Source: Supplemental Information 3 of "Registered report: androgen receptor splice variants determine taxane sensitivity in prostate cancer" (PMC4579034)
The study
The report plans to repeat a mouse xenograft experiment with two human prostate cancer lines that express different forms of the androgen receptor, a hormone-activated transcription factor. The original work also treated cultured cells with drugs that stabilise or destabilise microtubules and examined where receptor variants were located.

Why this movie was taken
The text does not describe it. It is probably part of the original cell-culture work, with the green signal probably a fluorescently tagged androgen receptor. Which receptor form, which cell line and whether any hormone or drug was added are not stated. There is one panel with one green channel on black, showing two main cells. There are 13 frames; the time between them is not given. Scale bar 10 µm.

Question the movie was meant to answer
Where is the green signal within each cell, and does its distribution change over time?

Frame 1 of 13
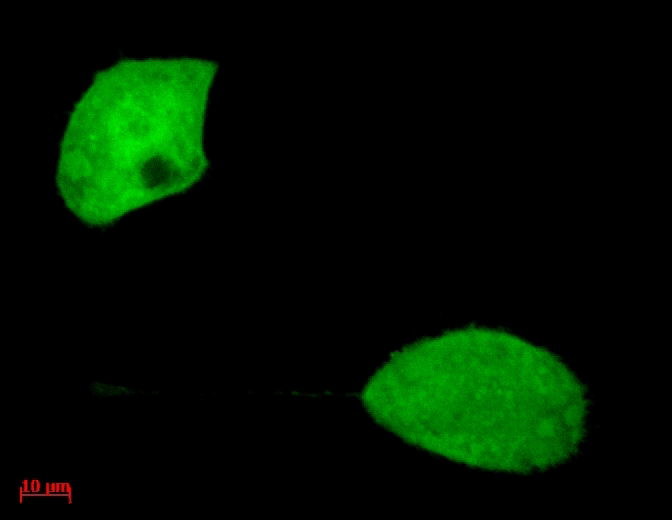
These are two living cells, probably human prostate cancer cells carrying a fluorescently tagged androgen receptor. In other work, the full-length receptor without hormone is held largely in the cytoplasm by Hsp90-containing chaperone complexes and moves to the nucleus once androgen is added (PMC3742830). Androgen binding exposes its nuclear localisation signal, so importins carry it through nuclear pores to its target genes; dynein moving along microtubules is thought to help deliver it (PMC10340777). Splice variants that lack the hormone-binding domain can enter the nucleus without androgen, and reports disagree on how far each depends on microtubules (PMC4695123, PMC10340777). The movie can therefore test whether the receptor shifts between compartments, though hormone and drug conditions are unknown.

At the start, the receptor is spread through both cell bodies, with no sharply outlined nucleus and no obvious filament pattern. In the upper cell a central zone of about 18 by 12 µm is already roughly 30% brighter than the periphery; that is the size of a nucleus, so some receptor is probably nuclear already. Beside it lies a round compartment about 6 µm wide that largely excludes the protein, probably a vacuole. The lower cell's signal is nearly even, so its nuclear boundary is hard to place. That cell tapers into a thin, faintly labelled process about 50 µm long, probably a trailing extension or retraction fibre.

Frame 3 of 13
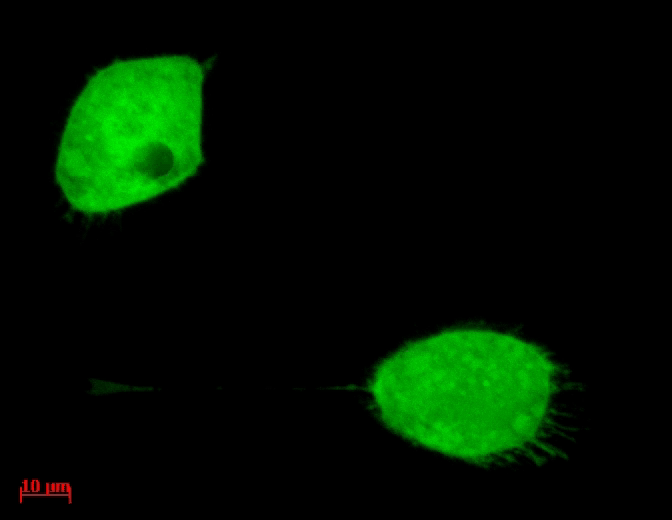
Both cells are contracting, while the receptor stays spread through the cell bodies with no further build-up in a nucleus. The lower cell shortens from about 45 to 36 µm, mostly by drawing in the end opposite its long process. There it leaves straight fibres several micrometres long, fixed outward where its edge had been. These are probably retraction fibres, membrane strands still attached to the substrate, rather than newly grown filopodia. The upper cell leaves similar strands at its lower margin and at one corner. The long process keeps its far tip in place, so it too is probably an anchored tether.

Actomyosin tension overcoming adhesion would explain this. In other cells, GEF-H1 released from microtubules activates RhoA and myosin, and both microtubule loss and taxane binding release it (PMC13751295). A microtubule drug of either kind is therefore possible, but light stress, partial loss of adhesion or entry into mitosis could also cause rounding. The brighter signal in both bodies probably reflects thickening cells, not new receptor, since each cell's total signal hardly changes. The upper cell's round compartment shifts and enlarges slightly, still resembling a vacuole.

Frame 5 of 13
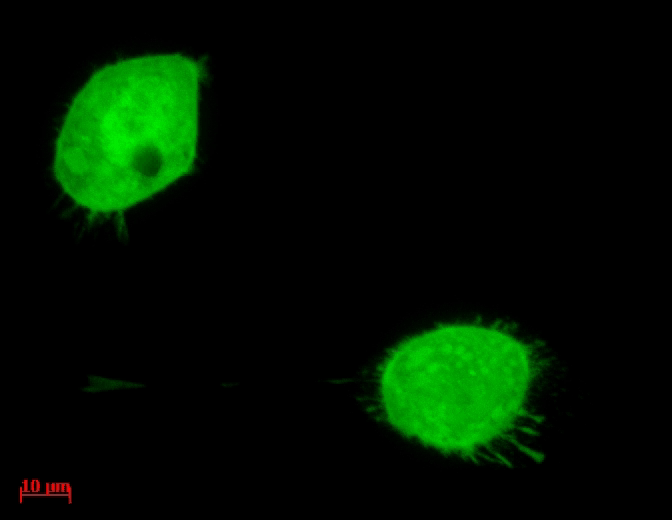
The lower cell keeps rounding up as contraction outpaces its adhesion. It shortens steadily from about 36 to 30 µm with little change in width, mostly by drawing in the end opposite the long process. The end facing the process also changes: its cone blunts, and short fibres now surround it, so tension there has probably pulled in the cone's base. The process's far tip stays put, but its middle shows only in fragments, so whether it has broken or left the focal plane is unclear. At least one club-ended fibre holds its tip in place as the body withdraws, supporting a retraction fibre.

The upper cell shrinks only slightly. Its lower fibres become clearer although that margin barely retreats, so some may be filopodia or strands coming into focus. Its round compartment has not kept enlarging.

The receptor still shows no nuclear shift. A smoother central zone in the lower cell, probably the nucleus, is about as bright as the mottled cytoplasm, so rounding alone has not redistributed it.

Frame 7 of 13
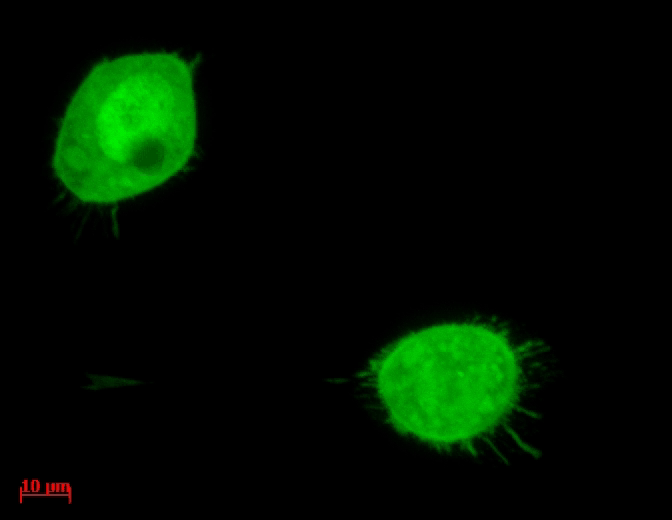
In the upper cell, the receptor now appears concentrated in the nucleus, because the cytoplasm has lost signal. The central zone has gained a sharp outline, with darker spots inside that are probably nucleoli and the vacuole-like compartment indenting its edge. It measures about 18 by 12 µm, as the bright centre did at the start. Its signal is almost unchanged while the surrounding cytoplasm dims by about 10%, so the nuclear-to-cytoplasmic ratio rises from about 1.3 to 1.4.

Net import, from androgen binding or from a variant that needs no hormone, would drain the cytoplasm, but it should also brighten the nucleus unless the nucleus is thickening or signal is being lost. The cell is also rounding, its straight lower side bowing outward, so its nucleus may simply fill more of the optical section.

The lower cell shows no such enrichment; its receptor stays mottled throughout, perhaps reflecting different expression or import. Its contraction is slowing, from about 30 to 28 µm long, and fibres keep their outer tips fixed as the body withdraws, further supporting retraction fibres. The anchored far piece of its process stays put, but a labelled fragment midway along the gap advances about 20 µm to the body. It is probably a membrane swelling drawn along a tether too thin to see, so the process is probably still connected.

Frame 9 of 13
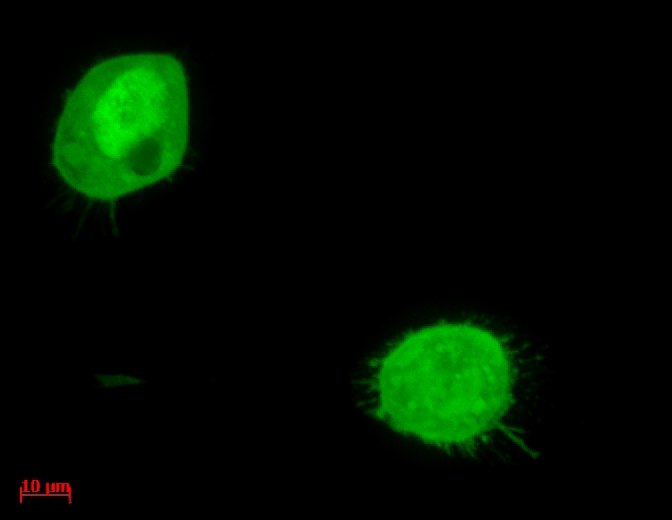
The upper cell's receptor becomes more concentrated in its nucleus relative to the cytoplasm, from about 1.4 to 1.5 times, and again the cytoplasm provides the change. It dims by nearly a tenth while the nuclear signal holds steady. The nuclear zone has not grown, which slightly weakens the idea that the nucleus simply fills more of the optical section. Cytoplasmic receptor may be moving into a nucleus that is thickening, or be retained there on chromatin, but a focus change is still possible and a nucleus that does not brighten is no proof of import. This cell also pulls in one flank by about 1.5 µm and loses sight of its corner fibre, so contraction continues.

The lower cell is now nearly round, about 26 by 24 µm, yet its centre is less than a tenth brighter than its periphery, with no clear nuclear build-up. The two cells share a field but differ, so rounding alone is not enough to produce strong nuclear contrast.

The long process's far tip is no longer fixed: its outer end draws in about 2.5 µm and loses its fork, while the inner end of this piece hardly moves. Its adhesion is probably failing and the piece shortening on itself. A faint speck now lies between it and the body on the same straight line, so a thin tether probably still joins them.

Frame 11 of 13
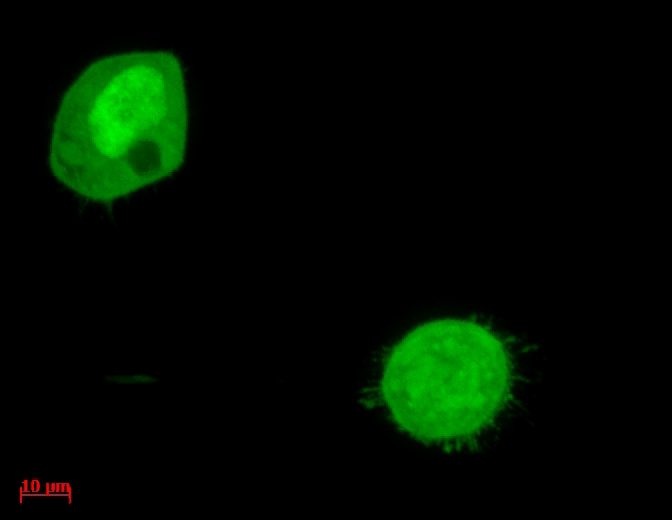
The lower cell has almost finished rounding, at about 25 by 24 µm, and contraction now mainly affects its remaining attachments. The process remnant narrows and both its ends shift about 2–3 µm toward the body. A faint speck between them travels about 13 µm inward over the same interval, far faster than the remnant itself. It is probably a membrane bead carried along a thin tether, so the piece is still connected: its adhesion is giving way and tension is reeling it in. The cell's thick forked fibre, still prominent midway through, largely disappears by the end.

The upper cell's receptor stays concentrated in a nucleus of similar size and signal, with a sharper edge and dimmer cytoplasm, about 1.6 to 1 by the end. However, its lower fibres fade at the same time and the vacuole-like compartment darkens, so a higher focal plane could explain part of this and some fibre loss; further import is not established. Its body barely shrinks, so its contraction has stalled.

The lower cell's receptor now also becomes slightly stronger centrally. A nucleus-sized but uneven central zone is about 14% brighter than the periphery, up from about 8%. Weak nuclear accumulation is possible, as is uneven cytoplasm packed around the nucleus. Mitotic mixing is possible, but no chromosome pattern supports it.

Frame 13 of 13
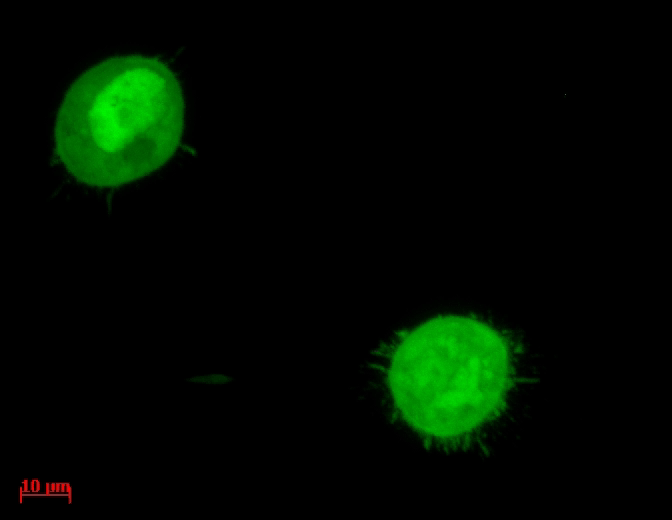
The upper cell now completes its rounding after the stall. Its remaining corners give way mainly in the last step, and it goes from about 27 by 29 to 26 by 26 µm. A club-ended fibre remains where one corner withdrew, as expected if membrane stays attached there.

The lower cell's process remnant shifts only about 1 µm at first, while the bead ahead of it advances another 7–8 µm toward the body. The remnant then jumps roughly 14 µm straight toward the body and shortens slightly. This strongly supports an unseen tether under tension, with the last adhesion probably releasing; uneven frame timing could exaggerate the jump.

The upper cell's receptor stays nuclear, at about 1.7 times the cytoplasm. Fibres near the substrate reappear and the vacuole-like compartment fades, perhaps because the focal plane is lower, yet the nuclear contrast persists. A higher focus therefore explains it less well. The nucleus itself is still no brighter, so import remains unproven.

The lower cell's receptor gathers into brighter patches within a central zone of about 17 by 13 µm, some 15–20% above the periphery. That is nucleus-sized but has no sharp edge, so it may be weak nuclear accumulation or unevenly packed cytoplasm. The cells end similarly round, with very different nuclear contrast.

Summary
Androgen receptor location depends on the balance between cytoplasmic retention, nuclear import and export. In other work, hormone frees the full-length receptor for import, while some variants enter without it (PMC3742830, PMC4695123). Here the tagged protein, probably a receptor form, starts spread through both cells, with a nucleus-sized centre about 30% brighter in the upper one (frame 1; frame interval unknown). In that cell a sharply bounded nucleus with probable nucleoli emerges by frame 7. Its ratio to the cytoplasm rises from about 1.3 (frames 1–5) to 1.4 at frame 7, 1.5 at frame 9, 1.6 at frame 11 and 1.7 at frame 13. The nuclear signal itself stays nearly constant; the cytoplasm dims by over a quarter after frame 5. The lower cell's signal turns patchy, and from about frame 9 its centre becomes slightly brighter, reaching 15–20% above the periphery, but it never outlines a sharp nucleus.

Meanwhile both cells contract and round up, probably because actomyosin tension overcomes adhesion. The lower cell shortens from about 45 to 30 µm by frame 5 and is nearly round by frame 9, leaving probable retraction fibres. Its long process holds until frame 7, starts releasing by frame 9 and jumps about 14 µm toward the body by frame 13. Labelled specks run along its line toward the body (frames 5–7 and 9–12), probably beads on a tether too thin to see. The upper cell completes its rounding only between frames 11 and 13.

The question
The movie answers this partly. In the upper cell, the signal goes from spread throughout, with a brighter centre (frames 1–5), to clearly stronger in the nucleus than in the cytoplasm (frames 7–13). In the lower cell it remains throughout the body, with only a weak, uneven central brightening late on. Distribution therefore clearly changes in one cell and, at most, slightly in the other.

The cause stays unresolved. The neighbour's periphery dims much less after frame 5, so a shared loss of light does not explain the upper cell's dimming cytoplasm. Net import into a thickening nucleus would fit, but the nucleus does not brighten, and focus or local loss of cytoplasmic receptor could also raise the ratio. Rounding alone explains it poorly: in a companion movie, under unknown conditions, a rounding cell's existing nuclear contrast falls slightly. Without a DNA marker, treatment details, frame interval or confirmed receptor identity, the movie cannot establish import rate, hormone response or microtubule dependence.

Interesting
1. The two cells round up alike but end with very different nuclear contrast, about 1.7 against less than 1.2. They may differ in expression, import capacity or cell-cycle state, or the lower cell may be lagging. I am confident of the difference, not its cause. Imaging many cells in three dimensions with DNA and nuclear-envelope markers, plus photobleaching to measure import, would test this.

2. Rounding accompanies nuclear enrichment in one cell. A microtubule drug could cause rounding through GEF-H1 and RhoA, and taxanes as well as destabilising drugs release GEF-H1 in other cells (PMC13751295), but light stress is equally possible; confidence in a drug effect is low. A cell in a companion movie also rounds, so the response is not confined to these two. Useful controls would be unexposed cells, vehicle, myosin or ROCK inhibition, and labelled microtubules.

3. The upper cell's vacuole-like compartment visibly indents its nucleus by frame 7, and the nucleus still looks indented at frame 13 as the compartment fades. It may press on the nucleus, or the nucleus may simply be lobed. I am fairly confident of the indentation, less of a mechanical cause. Lysosomal, endocytic and lamin markers in z-stacks would help.

